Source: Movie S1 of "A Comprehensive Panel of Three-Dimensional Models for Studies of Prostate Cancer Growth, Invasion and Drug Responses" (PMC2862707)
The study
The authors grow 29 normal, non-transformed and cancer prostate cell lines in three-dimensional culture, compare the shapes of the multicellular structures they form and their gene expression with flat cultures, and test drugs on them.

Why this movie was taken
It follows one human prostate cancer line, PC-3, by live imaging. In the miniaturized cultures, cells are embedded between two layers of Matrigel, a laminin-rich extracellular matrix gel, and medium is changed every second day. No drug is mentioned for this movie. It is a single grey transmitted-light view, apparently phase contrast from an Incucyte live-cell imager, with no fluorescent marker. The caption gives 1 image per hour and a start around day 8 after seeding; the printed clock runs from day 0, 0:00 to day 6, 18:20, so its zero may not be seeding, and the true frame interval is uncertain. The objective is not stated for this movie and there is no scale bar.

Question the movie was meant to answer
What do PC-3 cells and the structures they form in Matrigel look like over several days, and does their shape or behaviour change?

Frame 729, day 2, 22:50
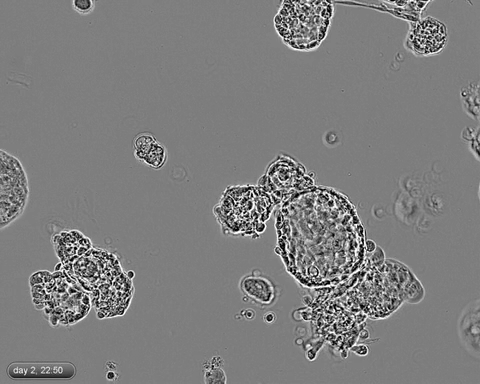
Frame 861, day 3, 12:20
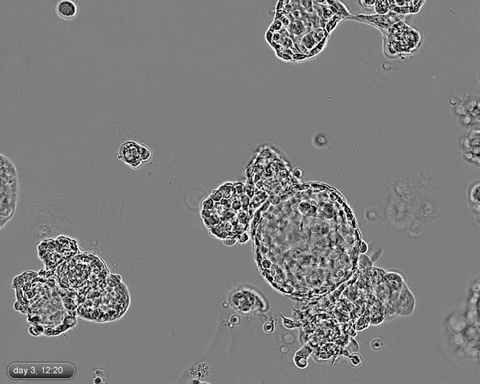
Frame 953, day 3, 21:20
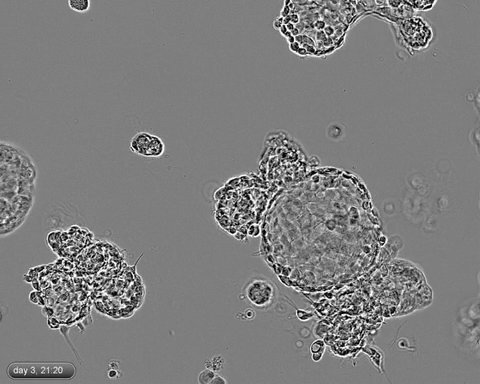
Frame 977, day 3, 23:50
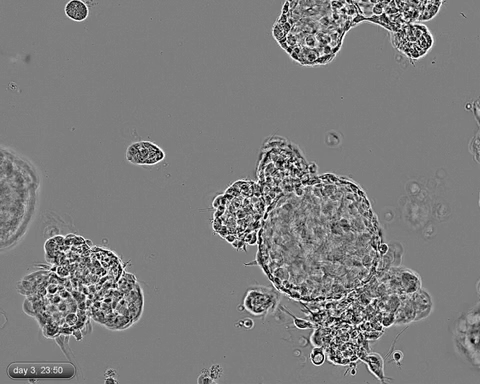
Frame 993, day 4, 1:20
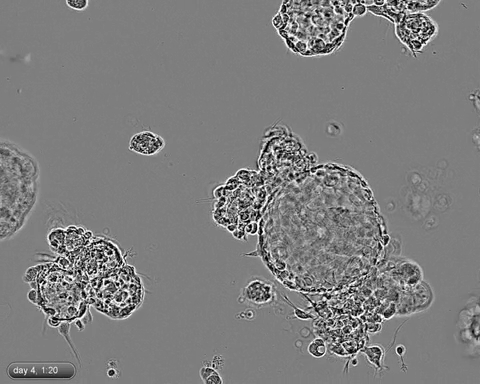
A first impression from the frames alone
Abrupt retraction shared by several colonies, twice, 49 clock hours apart. Seen: spikes present at day 2, 16:50 are largely short or gone at 17:20, and spikes present at day 4, 17:50 start to go at 18:20. Rounded cells bulge where they stood. Both events come with a disturbance of the view: specks vanish for good the first time, and the field shifts the second. Known: medium in this system is changed every second day. Inference: handling, by cooling, fresh serum or a mechanical jolt, triggers contractile rounding of invading cells across the field. If so, a routine medium change resets the invasion phenotype, and any assay scored soon afterwards would be biased. The background does not mention this.

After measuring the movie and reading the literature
Feeding probably makes invading cancer cells pull back
Twice in one movie, 49 clock hours apart, prostate cancer colonies pulled in many of their invading spikes just as the dish appears to have been handled, and the source paper already says that fresh medium temporarily delays and partly reverses this invasion.

The limits come first. There is no feeding log, no mock-handling control and no second movie, so what caused the event cannot be tested here.

PC-3 cells in Matrigel first make smooth balls of cells, then send out spikes and chains that invade the gel. The first reader saw these spikes withdraw twice and suspected medium changes.

The withdrawal is real. Between clock day 2, 16:50 and 17:20, spikes shorten on the lower-left group and around the large spheroid, and a few round cells sit where spikes stood. From day 4, 17:50 it happens again, over about two hours. With the images aligned, protrusions fell in four of four colony regions at both events. Colony area fell in four of four regions at the first and three of four at the second. None of 24 other positions showed more than two regions falling in either measure. The colonies had been growing and grew again afterwards; spikes returned within about a day after the second event but took longer after the first.

Some results count against a simple story. Whole-field protrusion area alone does not pick out the first event. The top group's response to the first event is unclear, because one measurement shows no loss and the other rests on very few pixels.

Loss of focus is unlikely. A sharpness measure that detects a half-pixel blur hardly changes across the events, and blur does not imitate the loss of spikes.

Someone probably touched the dish both times: dust disappears at the first event, and the field makes its largest later jump at the second. Forty-nine clock hours fits feeding every second day, if the printed clock is right; the caption gives a different image interval. Cooling or a jolt cannot be separated from fresh medium.

The source paper settles the novelty. In the paragraph citing this movie it says transformation 'could be temporarily delayed and even partially reverted upon feeding fresh medium'. The figures opened do not plot this. The mechanism is untested. Serum lipids are a lead, since a review reports that LPA and S1P inhibited PC-3 invasion in this group's model; the original paper could not be opened.

What is left is detail from one field: the pullback is fast, shared, and comes with a loss of colony area. Whether it biases invasion scores is an open question. Mock handling, conditioned medium, serum-free medium and serum, followed with z-stacks every few minutes, would decide.

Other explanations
1. Mechanical jolt or cooling during handling, without need of fresh medium: for, both events come with dust loss or field shift. Against, nothing decisive; blank images at frames 97, 1006 and 1141 were not followed by retraction but may be autofocus failures. Cannot be separated here. About 13%.
2. Focus change or spikes leaving the plane: for, texture coarsens for a few images at event 1, and only one plane was imaged. Against, steady sharpness by a measure that does detect slight blur, blur does not mimic spike loss, and colony area falls for hours. A Gaussian blur is only a stand-in for real defocus. About 4% as sole cause.
3. Ordinary protrusion turnover: for, thin area is noisy and event 1 does not stand out on it alone; single tails come and go. Against, 4 of 4 regions twice, 0 of 24 controls. About 2%.
4. Splice or clock artefact: repeats are video padding and the same colonies carry on. Below 1%.

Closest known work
Nearest, opened: PMC2862707 (source). Same cells, same movie, states that feeding delays and partly reverts invasion. Left as new: only the time course (0.5 to 2 clock h), the synchrony across regions and the fall in colony area.
PMC13702784 (review, passages opened): says LPA and S1P inhibited PC-3 invasion in the group's 3D model via LPAR1; not about feeding in the passages read.
PMC4014501 (same group's image-analysis screen, passages opened): PC-3 invasion model and inhibitors of actin regulators; the passages read do not describe feeding-induced retraction.
PMC3330266 (Härmä 2012, LPA and S1P block invasion; tried, not in the open collection): known here only by title and the review's sentence; it may describe the effect of serum on feeding, unchecked.
Other hits were read only as openings; none matched.

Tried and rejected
Template matching of the dust streak failed (it matched cells too), so its loss rests on the images. Whole-field thin area alone could not separate event 1 from noise. Unaligned boxes were confounded by the field shift, showing colony area rising in 2 of 4 regions at event 2 and no loss of top-group protrusions at event 1; the aligned repeat gave 1 of 4 rising and a fall from very few pixels. Looked for a third event 48 h earlier: one tail lost gradually, not counted. The last images show no retraction; the movie ends at about the next expected slot. Blank images used as sham handling are uninformative. Earlier wording that cells round up across the field is withdrawn: rounding was seen by eye in a few cells.

